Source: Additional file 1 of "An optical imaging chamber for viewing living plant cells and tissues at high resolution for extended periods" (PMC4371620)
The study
The authors design a closed, liquid-perfused chamber for microscopy of living plant samples. The sample sits on a thin stainless steel mesh just under a cover glass; the mesh separates it from the direct flow of medium. They test the chamber with different Arabidopsis materials.

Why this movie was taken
It is the low-magnification test of conditions inside the chamber. Sterilised Arabidopsis thaliana seeds were placed inside and continuously perfused with quarter-strength MS liquid medium (3 ml/h, recycled from a 1 litre reservoir). The chamber was kept in a growth room at 23°C with a 16 h photoperiod and removed briefly for imaging on a stereo microscope with transmitted and reflected light. No fluorescent marker is described for this movie; colours are those of the ordinary light image. The genotype is not stated. Single panel, 19 frames at intervals of 1 day or more, labelled Day 0 to Day 31 (the methods say 28 days). Moiré patterns in the background come from the illumination and the mesh grid. Scale bar 1 mm.

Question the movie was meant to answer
What happens to Arabidopsis seeds kept in the perfused chamber over several weeks, and when do any changes occur?

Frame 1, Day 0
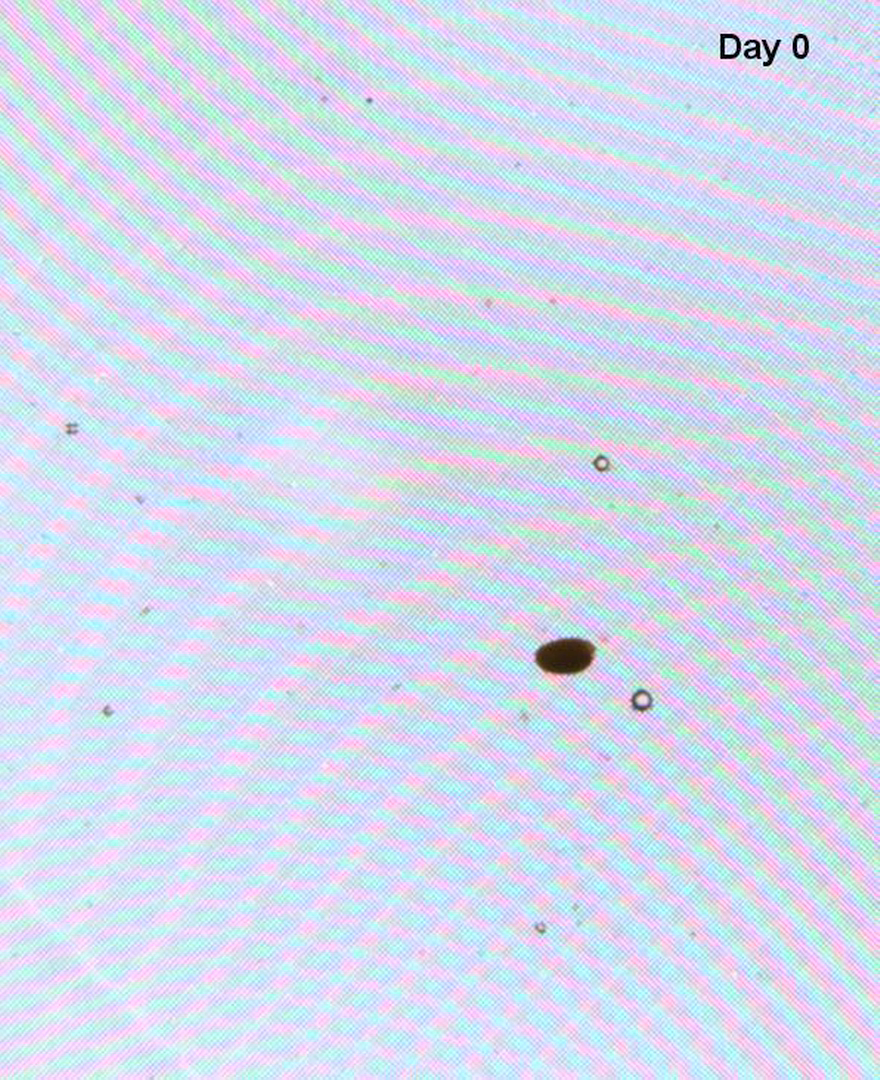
The system is a single Arabidopsis seed: a nearly full-grown embryo with two cotyledons, a hypocotyl and a radicle, folded inside one living layer of endosperm and a dead, tannin-rich testa. In other work, a dry seed that takes up water restarts respiration and translation within hours. Gibberellin then outweighs abscisic acid, the endosperm over the radicle tip loosens its walls, and lower hypocotyl and radicle cells elongate until the testa and then the endosperm rupture. The embryo first lives on stored oil and protein, and must green and photosynthesise before these run out.

The experiment asks whether a seed confined between mesh and cover glass can complete this sequence. The flowing quarter-strength MS must deliver water, ions and dissolved gases, while the growth room supplies warmth and long days.

At Day 0 the seed is still closed: its outline is a smooth, compact oval, with no split in the coat and no radicle or root hairs outside. It looks dark brown because the pigmented testa and dense embryo block the transmitted light, so the embryo's state is hidden. The seed is probably already imbibing, but one frame cannot show swelling or prove viability. The small rings nearby are probably air bubbles.

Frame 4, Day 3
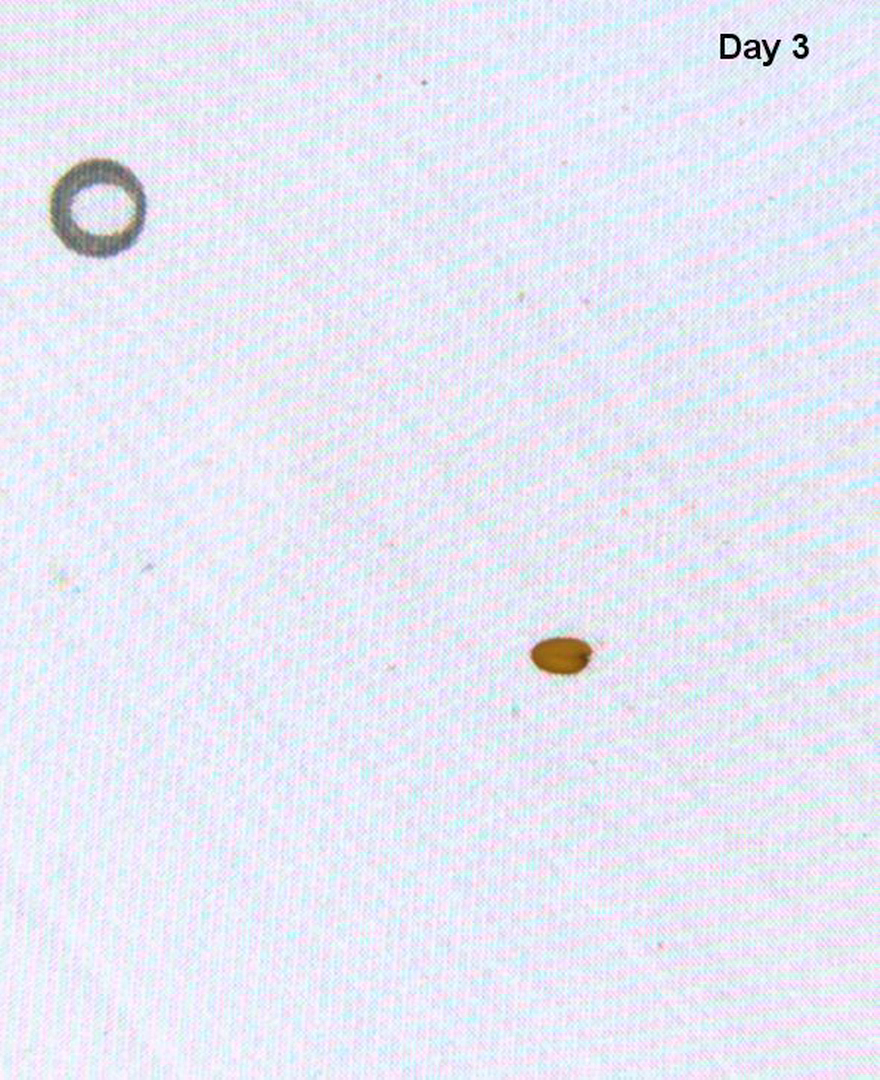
The seed has taken up water but has not germinated. Over three days it lets progressively more light through, most clearly by Day 1 and Day 2, probably because water replaced air in the dry testa and between the embryo's parts, so less light is scattered. Leached pigment or brighter illumination may add to this. A small notch and faint line now show at one end, probably the hilum and micropyle region and the furrow between the folded radicle and cotyledons. The outline has not measurably enlarged, and no split or radicle is visible.

In other work, non-dormant, chilled Arabidopsis seeds in light usually rupture the testa within one to two days, so this seed is slow. Residual dormancy, with abscisic acid still holding back endosperm weakening, is one possible cause; limited oxygen under liquid is another. Imbibition is physical and happens in dead seeds too, so viability remains unproven.

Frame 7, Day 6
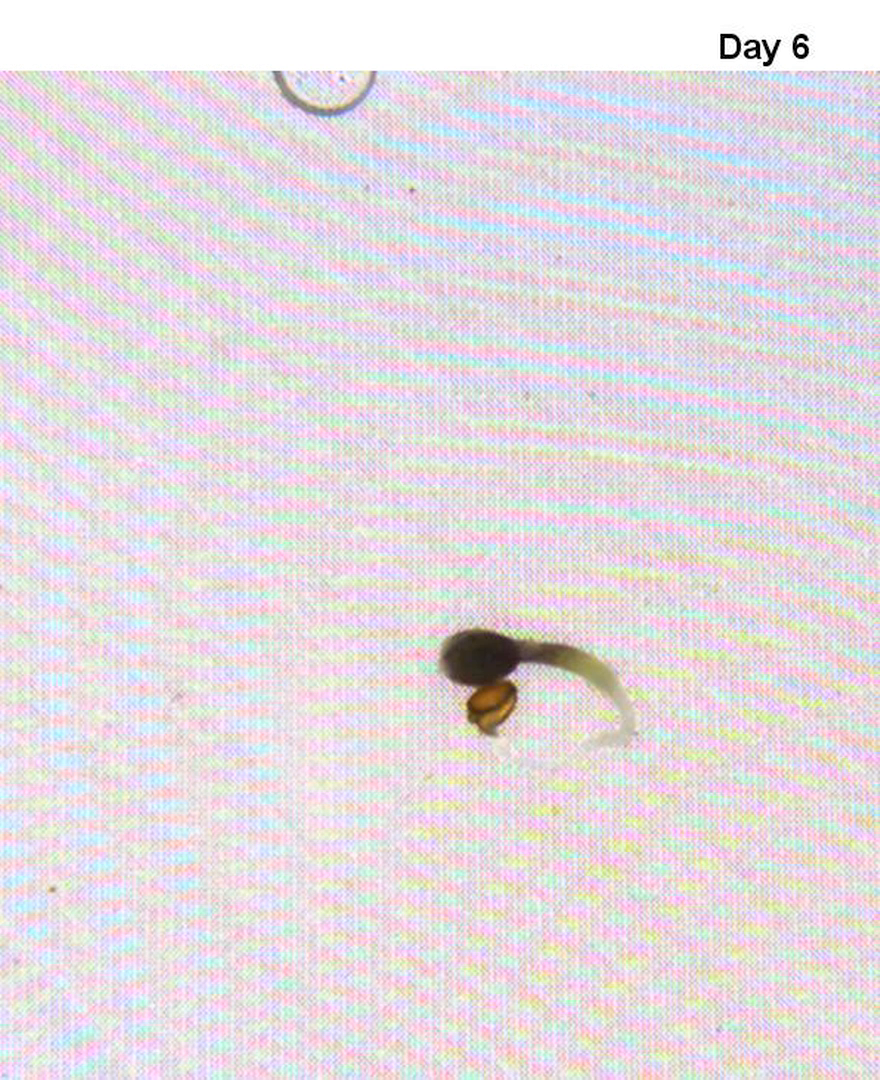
The seed has germinated, proving it viable, and the embryo is becoming a photosynthetic seedling. By Day 4 the coat has split and the curled, pale embryo bulges out. By Day 5 the cotyledons are free, still pressed together, on an arched hypocotyl. This speed fits elongation of cells already present: turgor stretches loosened walls, probably fuelled by stored oil.

The cotyledons turn from pale to olive by Day 5 and are larger and much darker by Day 6, while colour fades down the hypocotyl. Light is probably driving chlorophyll synthesis and chloroplast building there; anthocyanin or dimmer exposure may add to the darkness.

By Day 6 a faint, pale root-like strand curves from the hypocotyl base toward the empty coat. The root end was at the coat on Day 5, so its growing tip may still be caught and have pushed the coat along. Oxygen supply and any residual dormancy therefore delayed germination at most.

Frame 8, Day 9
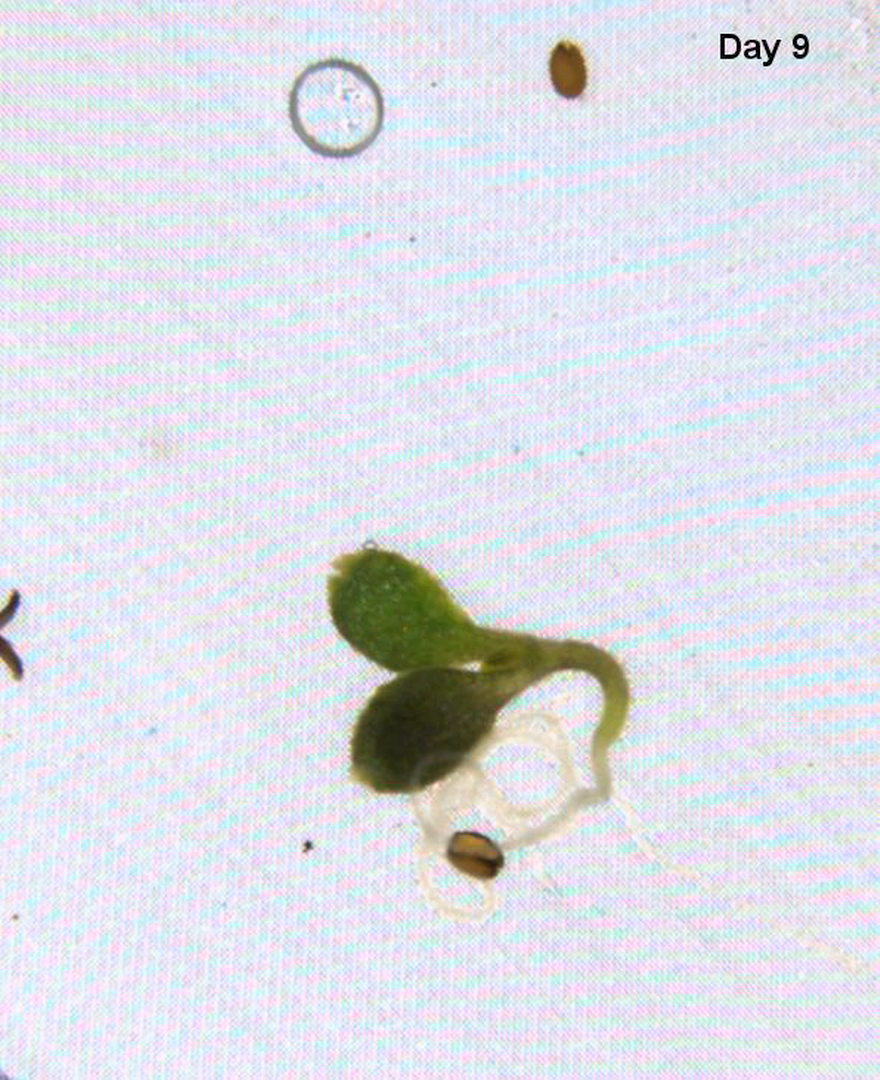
The seedling is now established and probably living largely on its own photosynthesis. Its cotyledons have separated and grown to about twice their Day 6 length. One is clearly green, so chlorophyll was probably a large part of its Day 6 darkness; the other is still dark olive, so added pigment or simple shading cannot be excluded there. Such growth is mostly cell expansion in other Arabidopsis cotyledons. The greener cotyledon already has a small notch with a pale flap at its tip, a first sign of margin damage or tearing. A small green bump between the petioles is probably the first leaf pair, which would mean the shoot meristem is active.

The colourless root has lengthened fastest, coiling well past the empty coat, so its tip is no longer held there, if it ever was. Tip growth confined between mesh and glass, with little directional cue from gravity if the chamber lies flat, could produce these loops. A second thin, nearly straight root leaves the hypocotyl–root junction, probably an adventitious anchor root. In other work such junction roots appear in about 12% of wild-type seedlings, and in most seedlings of a line whose primary root is inhibited by excess iron (PMC13725250).

The furrowed, dark-edged body beside the coils is the shed coat. A smoother seed-like body farther off has a pale notch at one end and no root, so it may be an ungerminated seed or another coat. Two dark, curved organs at the edge of the view are probably a second seedling's cotyledons.

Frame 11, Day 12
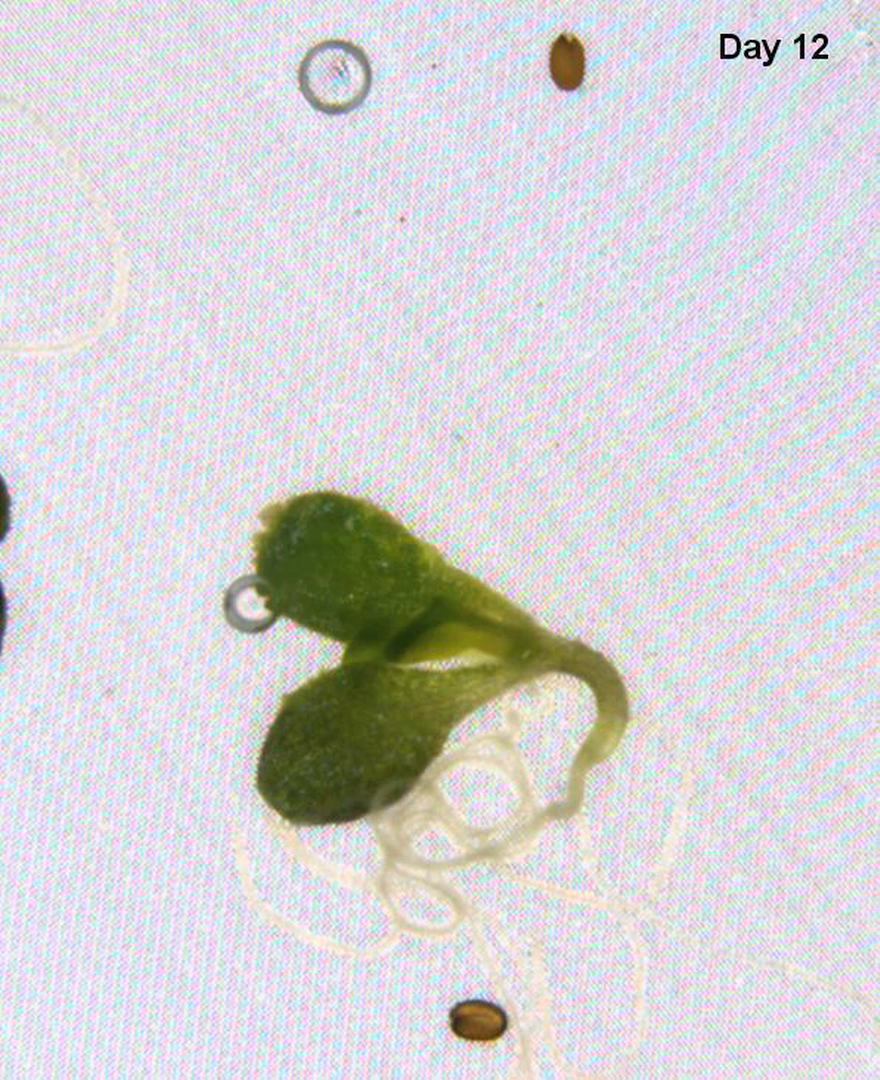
The seedling is shifting growth from its cotyledons toward organs made after germination. The bump between the petioles has become a first leaf pair, confirming an active shoot meristem. One leaf is already elongated; a sharp dark edge across its outer half suggests that its blade is folding back over itself. The other's tip is just emerging between the cotyledon blades. The cotyledons still contribute: from base to tip they lengthen by a little under half over these three days, with no slowing yet, and the one that was dark olive is now green, so its photosynthetic tissue is probably still being built.

Below ground, new thin roots spread out while the old coils keep their shape. Elongation is therefore confined to the tips and new branches, probably laterals and anchor roots founded by pericycle divisions, fed by cotyledon sugars and patterned by auxin. The hypocotyl has essentially stopped elongating, as expected in light.

A root loop enters from outside the field, above the pair of enlarging, dark cotyledon-like organs seen since Day 9. Both probably belong to a second seedling, so chamber conditions support more than one plant. The distant seed-like body still shows no root. The furrowed one below the roots is this seedling's shed coat, displaced from the coils.

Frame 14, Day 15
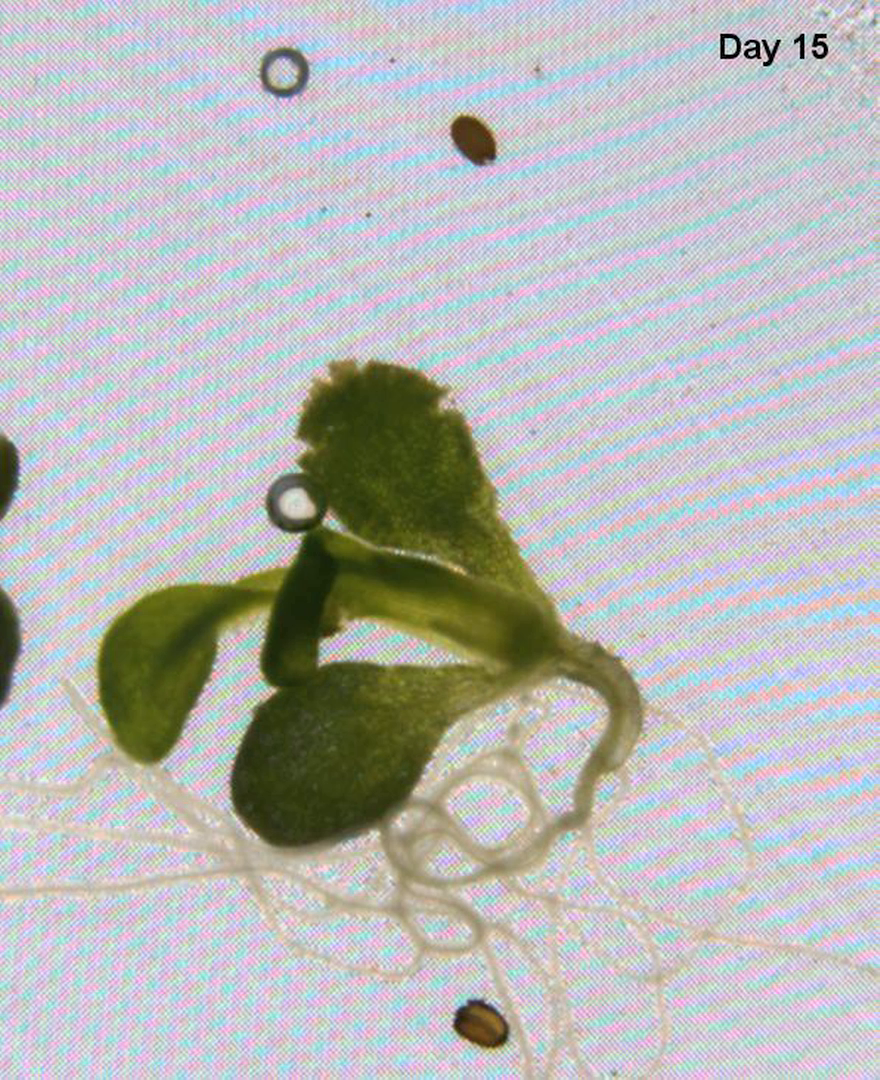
The shoot is putting most of its growth into its first true leaves, probably the simultaneous first pair. One leaf has more than doubled in visible length, emerging beyond the cotyledons with a narrow petiole-like base and a broadening, downcurved blade. The other stays sharply bent, its folded distal part darkening and lengthening back across itself. Both probably buckle because expanding tissue meets glass, mesh or the cotyledons.

The cotyledons are now slowing, gaining only a tenth to a sixth in length. The upper one swings away, probably pushed by the leaves. Its margin, already notched at the tip, opens further splits along both sides by Day 13–14, edged with brownish tissue. Dead margin cells that cannot stretch with the living interior could explain this; a constraint or waterlogging injury is also possible.

The hypocotyl, evenly green earlier, now shows a darker core inside a clear outer layer. The epidermis and cortex have probably lost pigment or become waterlogged while the inner tissues stay green.

Several new roots cross beyond the lower cotyledon, some perhaps the neighbour's, while old coils stay fixed. The shed coat lies below them. The distant seed-like body has turned and shifted but shows no root, so nothing suggests that it is growing.

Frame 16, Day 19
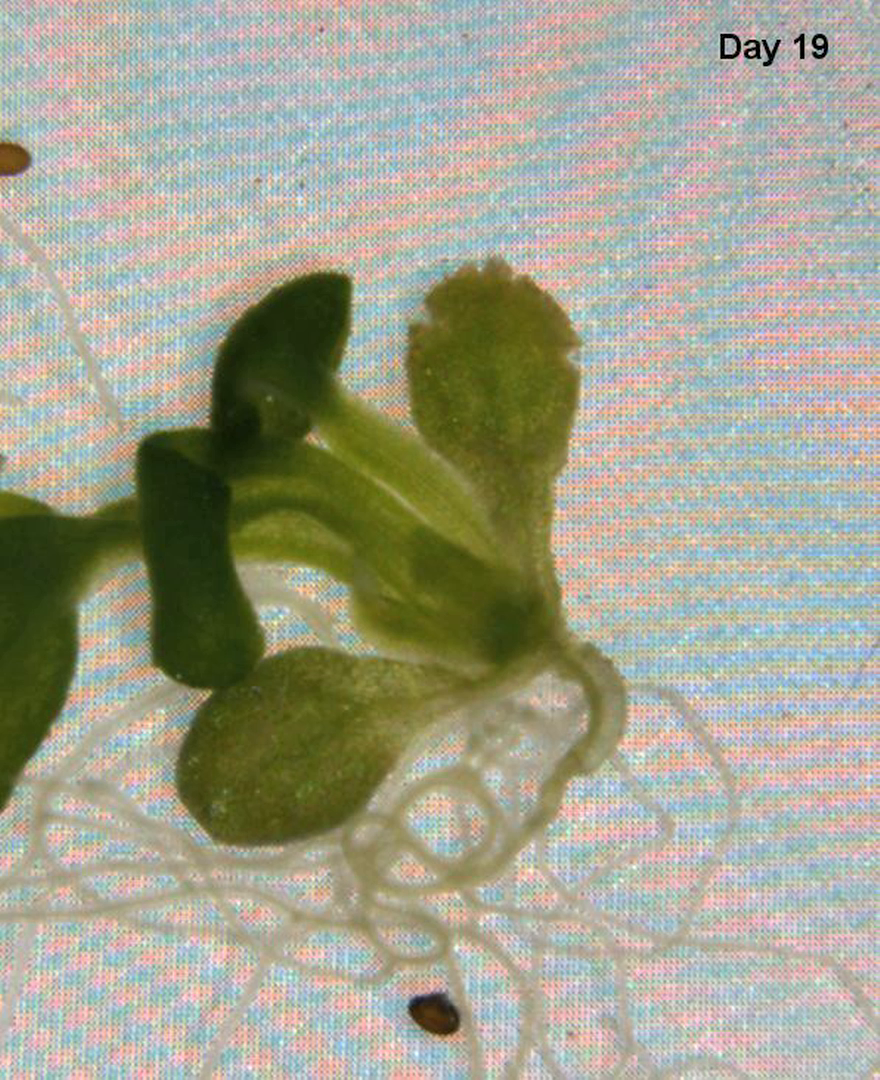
The shoot has moved beyond its first leaf pair and is now building a rosette. Between Day 16 and Day 19 at least two further leaves become visible: one beside the upper cotyledon, with a long, pale petiole and a dark, curled blade, and a shorter pale one below the bent leaf, so the shoot meristem is still founding organs. The distal part of the bent first-pair leaf lengthens by about half since Day 15 and widens clearly, while its partner reaches beyond the field. The long petioles may reflect crowding, shade or ethylene trapped around submerged tissue.

The cotyledons have essentially stopped enlarging. They turn olive-brown while leaves in the same frame stay deep green, so exposure alone cannot explain the change. They are probably starting to senesce, breaking down chlorophyll and exporting nitrogen to younger organs; stress is an alternative. The upper cotyledon's notches barely spread, which argues against advancing decay.

The hypocotyl's green core is now clearly separate from a pale outer sheath, so its outer tissues are probably degenerating around living vascular tissue.

New roots thicken the network, including a stout one appearing beneath the leaves. The distant seed-like body shows no root.

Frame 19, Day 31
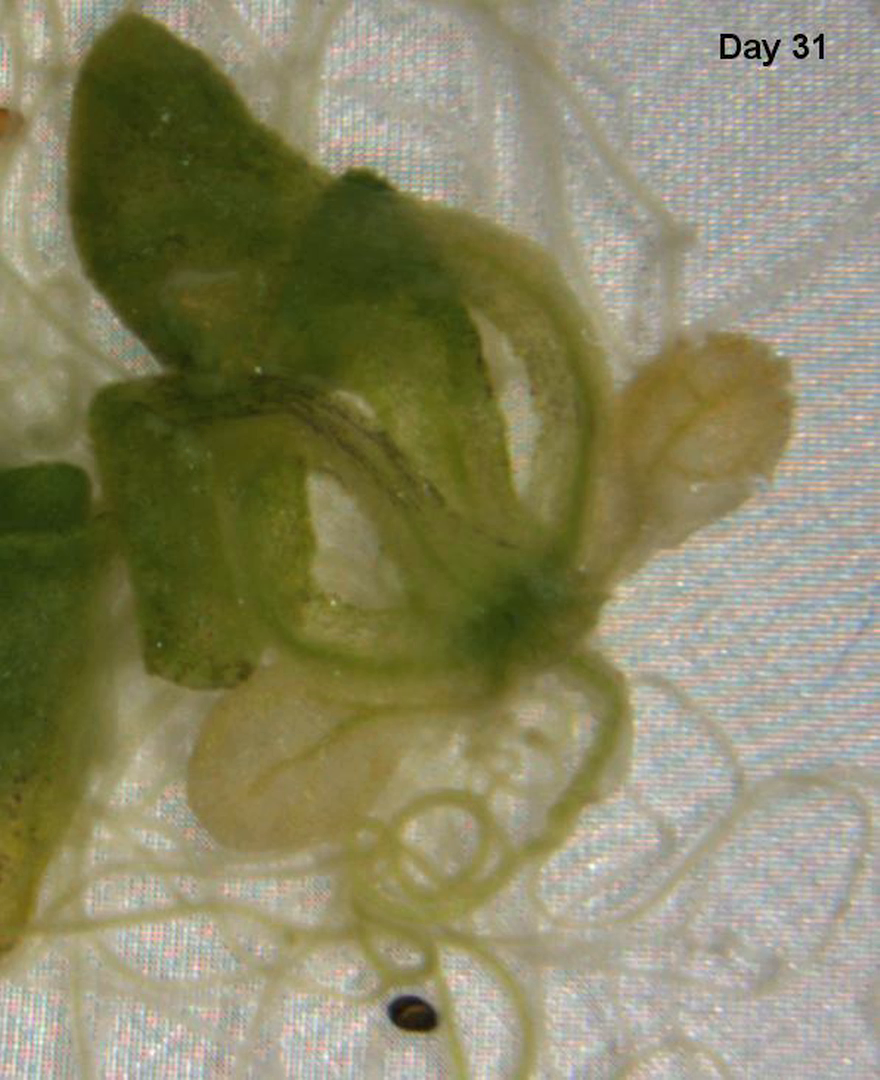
The rosette keeps making leaves while its oldest organs senesce. Leaf growth is fastest up to Day 23: the upper leaf's blade becomes about half as long again and clearly broader, probably mainly by cell expansion. The adjacent cotyledon swings outward, probably pushed by the thickening petiole. Older blades then enlarge little, but two younger leaves are still developing. One broadens and crosses the upper petiole by Day 31; the other loops between the bent leaf and the lower cotyledon. Shoot growth has slowed, not stopped.

The cotyledons turn brown-orange by Day 23 and pale tan by Day 31, while the lower one's veins stay greener. That supports the Day 19 reading of senescence: mesophyll chlorophyll is lost first, and persisting veins could export nutrients.

True leaves begin to fade by Day 26 and are olive by Day 31, when the first-pair partner at the field's edge yellows. Dark streaks along the bent leaf's proximal part from Day 26 are probably dead, phenolic-rich cells; crowding, submergence or nutrient limitation may contribute.

Roots multiply. The old coils turn yellow-green, most clearly by Day 26, while thin outlying roots stay pale, possibly because older illuminated roots form chloroplasts. The hypocotyl keeps the green core it already had, inside its pale sheath. Neither the shed coat nor the distant seed-like body produces a root.

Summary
The seed completed a shift from stored reserves to self-sustaining growth. It took up water but stayed closed through Day 3. The coat split by Day 4 and the cotyledons were free by Day 5, probably through turgor-driven elongation of embryo cells. The cotyledons darkened by Day 6 and had separated by Day 9, one clearly green and the other by Day 12, so photosynthesis probably replaced stored oil as the carbon source.

The colourless root grew at its tip into coils that kept their place while new roots branched outward from Day 9 on. The shoot meristem then took over: a first leaf pair was evident by Day 12, expanded strongly by Day 15, and was joined by further leaves by Day 19. Cotyledon growth slowed after Day 12 and had essentially stopped by Day 15–19. The cotyledons turned olive-brown by Day 19 and pale tan by Day 31, probably exporting nutrients to younger organs. Leaf expansion was fastest until Day 23, then slowed, and older leaves faded from Day 26 while roots still multiplied.

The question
The movie answers it clearly for one plant and partly for the chamber. Perfused Arabidopsis can germinate (Days 3–5), green (Days 5–12), make leaves (Days 9–15) and keep growing for about a month (Day 31), so water, nutrients and gas exchange were sufficient. Decline appears in cotyledons from Day 19 and leaves from Day 26.

Germination frequency remains unknown. The furrowed body below the roots is the coat shed by this seedling. A second seed-like body, notched at one end, never shows a root and may be an ungerminated seed or another coat, while organs at the field's edge suggest a second seedling. Without plants grown outside the chamber, slow germination and later decline cannot be attributed to it. The labels' 31 days also disagree with the methods' 28.

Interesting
1. The lower cotyledon lost mesophyll colour before vein colour (Days 23–31). This fits ordered senescence with nutrient export; I am fairly confident of senescence, less of export. Test with SAG12 reporters, chlorophyll fluorescence and ¹⁵N tracing, against age-matched plants on agar.

2. The old root coils became yellow-green by Day 26, while thin outlying roots in the same frames stayed pale, so lighting alone is unlikely. Illuminated older roots may be forming chloroplasts; in other work, overexpressing the regulator GLK2, or a factor acting partly through cytokinin signalling, turns roots green (PMC12073186). The hypocotyl was green from Day 9 and kept a green core as its outer layer turned clear by Days 15–19. I am moderately confident. Test with chlorophyll autofluorescence, cross-sections and shading of the roots.

3. One cotyledon had a notch at its tip by Day 9 and more along both margins by Days 13–14, while the other stayed comparatively smooth. Most splits opened while the cotyledon was still lengthening and barely spread once growth stopped, which fits dead margin cells tearing as living tissue expands; local contact or waterlogging could also injure them. My confidence is low. Test with propidium iodide staining in chambers of different depth and oxygen supply.

